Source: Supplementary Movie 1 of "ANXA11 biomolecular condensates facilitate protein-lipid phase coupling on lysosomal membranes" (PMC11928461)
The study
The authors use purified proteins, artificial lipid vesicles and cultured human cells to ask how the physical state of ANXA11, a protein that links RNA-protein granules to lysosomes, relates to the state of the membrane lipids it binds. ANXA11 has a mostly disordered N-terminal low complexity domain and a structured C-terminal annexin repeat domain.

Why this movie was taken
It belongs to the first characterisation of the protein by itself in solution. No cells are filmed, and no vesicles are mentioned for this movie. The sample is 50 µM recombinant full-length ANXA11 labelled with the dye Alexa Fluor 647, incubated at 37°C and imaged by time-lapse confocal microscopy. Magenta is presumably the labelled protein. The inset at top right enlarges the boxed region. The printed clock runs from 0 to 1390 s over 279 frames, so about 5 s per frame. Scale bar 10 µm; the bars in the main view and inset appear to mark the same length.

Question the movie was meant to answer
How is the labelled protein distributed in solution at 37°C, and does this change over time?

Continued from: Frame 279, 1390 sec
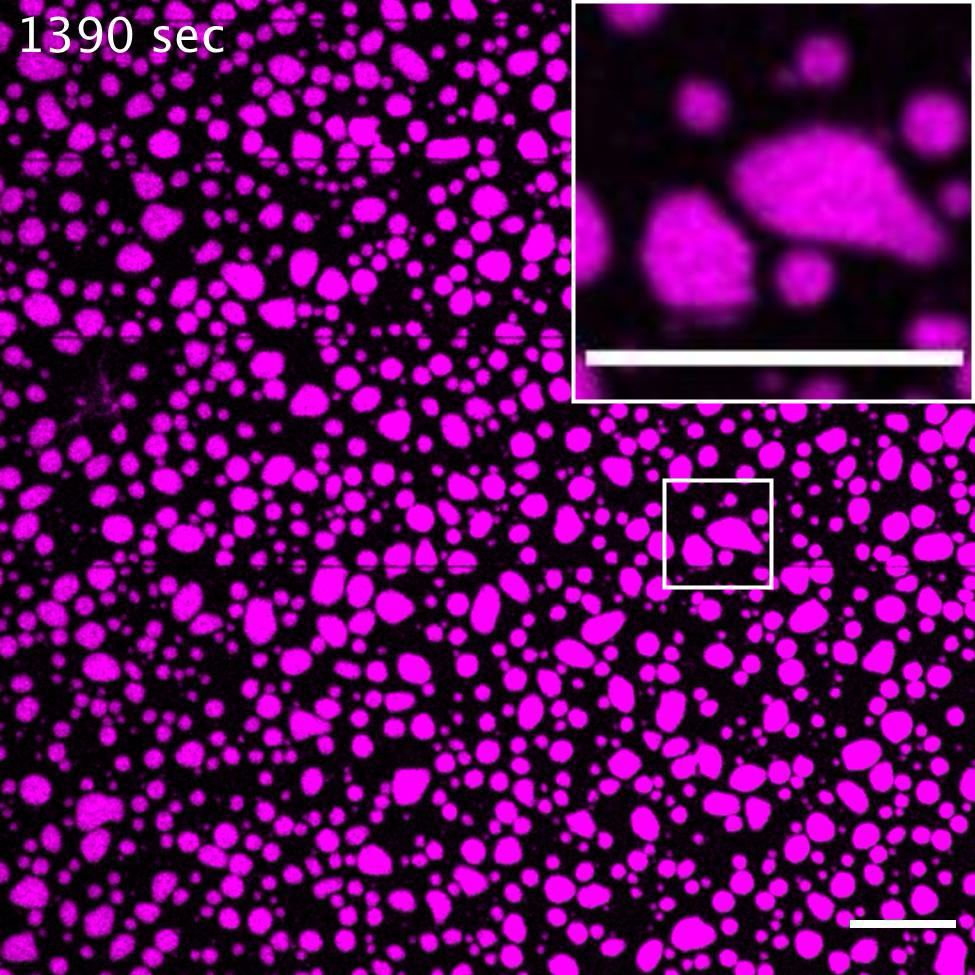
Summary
ANXA11 separates into a dense protein phase and a dilute surrounding solution, probably through weak contacts involving its disordered N-terminal domain. The movie does not test which domain is responsible, but in earlier work the purified N-terminus formed droplets and the C-terminus did not [PMC6890474]. About 200 mostly submicrometre condensates are already detectable at 0 s, covering about 1% of the plane, so condensation began before recording. By 350 s, more than 800 bodies, many of them 1–2 µm, cover about 16%. Many appear ready-made within one 5 s frame and then stay put, which suggests they form in the solution above, sink and stick to the glass; those present early also swell modestly. Landings and contact then drive coarsening. In the enlarged region, separate bodies merge from about 260 s, a pair becomes a large ellipsoid at 480–485 s, this joins a still-broadening teardrop by 555 s, and a necked pair at 700 s is one smooth oval about 15 s later. Necks usually fill within seconds to tens of seconds, so the material flows, but outlines then settle short of round, probably because edges adhere to the glass or the material stiffens. Landings on bare surface fall from nearly 300 in the first 175 s to a few per interval after 1050 s, as if the suspension had emptied, whereas about ten or more fusions per interval continue to the end.

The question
Labelled ANXA11 is concentrated in discrete condensates throughout, and their distribution changes: small, sparse puncta at 0 s (median about 0.5 µm) become many micrometre-sized bodies by 350 s, then larger and often oval or irregular ones covering about 31% of the plane by 700 s. From 1050 to 1390 s coverage changes little (35% to 37%), while their number falls slowly. The movie answers this clearly for the imaged plane. It answers only partly for the whole solution, because one plane cannot separate new condensation from settling. The fusions near 485, 555 and 715 s support liquid-like behaviour, but the incomplete rounding leaves viscosity and ageing open. Without comparison conditions, the movie cannot show that 37°C is the cause.

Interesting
First, small condensates persist beside much larger ones. From about 705 to 1380 s, small bodies that stay unmerged keep their area (typical change within about 10%), and essentially none vanish other than by joining a neighbour. Protein transfer through solution is probably slow, with contact controlling size. I am confident of the observation; bleaching whole droplets and tracking isolated ones for hours would test the cause.

Second, fused bodies keep oval or tapered outlines; one oval does so for over ten minutes. This could reflect adhesion, which might matter for a protein that coats lysosomes, or stiffening with age. Adhesion seems more likely to me, with moderate confidence, because new contacts still fuse late in the movie. Passivated glass, z-stacks and photobleaching recovery at different ages would separate them.

Third, a faint, branched, labelled structure can be traced among the condensates from about 180 s and brightens steadily to 1390 s, while the solution beside it stays dim. It might be a fibrous ANXA11 assembly, or a contaminating fibre that gathers protein or dye. The isolated N-terminal domain forms amyloid fibrils from condensates, with a half-time of about 1.6 h [PMC10401653], so a fibre within minutes would be early. Confidence in its identity is low, as I see only one. Replicates, a dye-only control, an amyloid dye and electron microscopy would help.

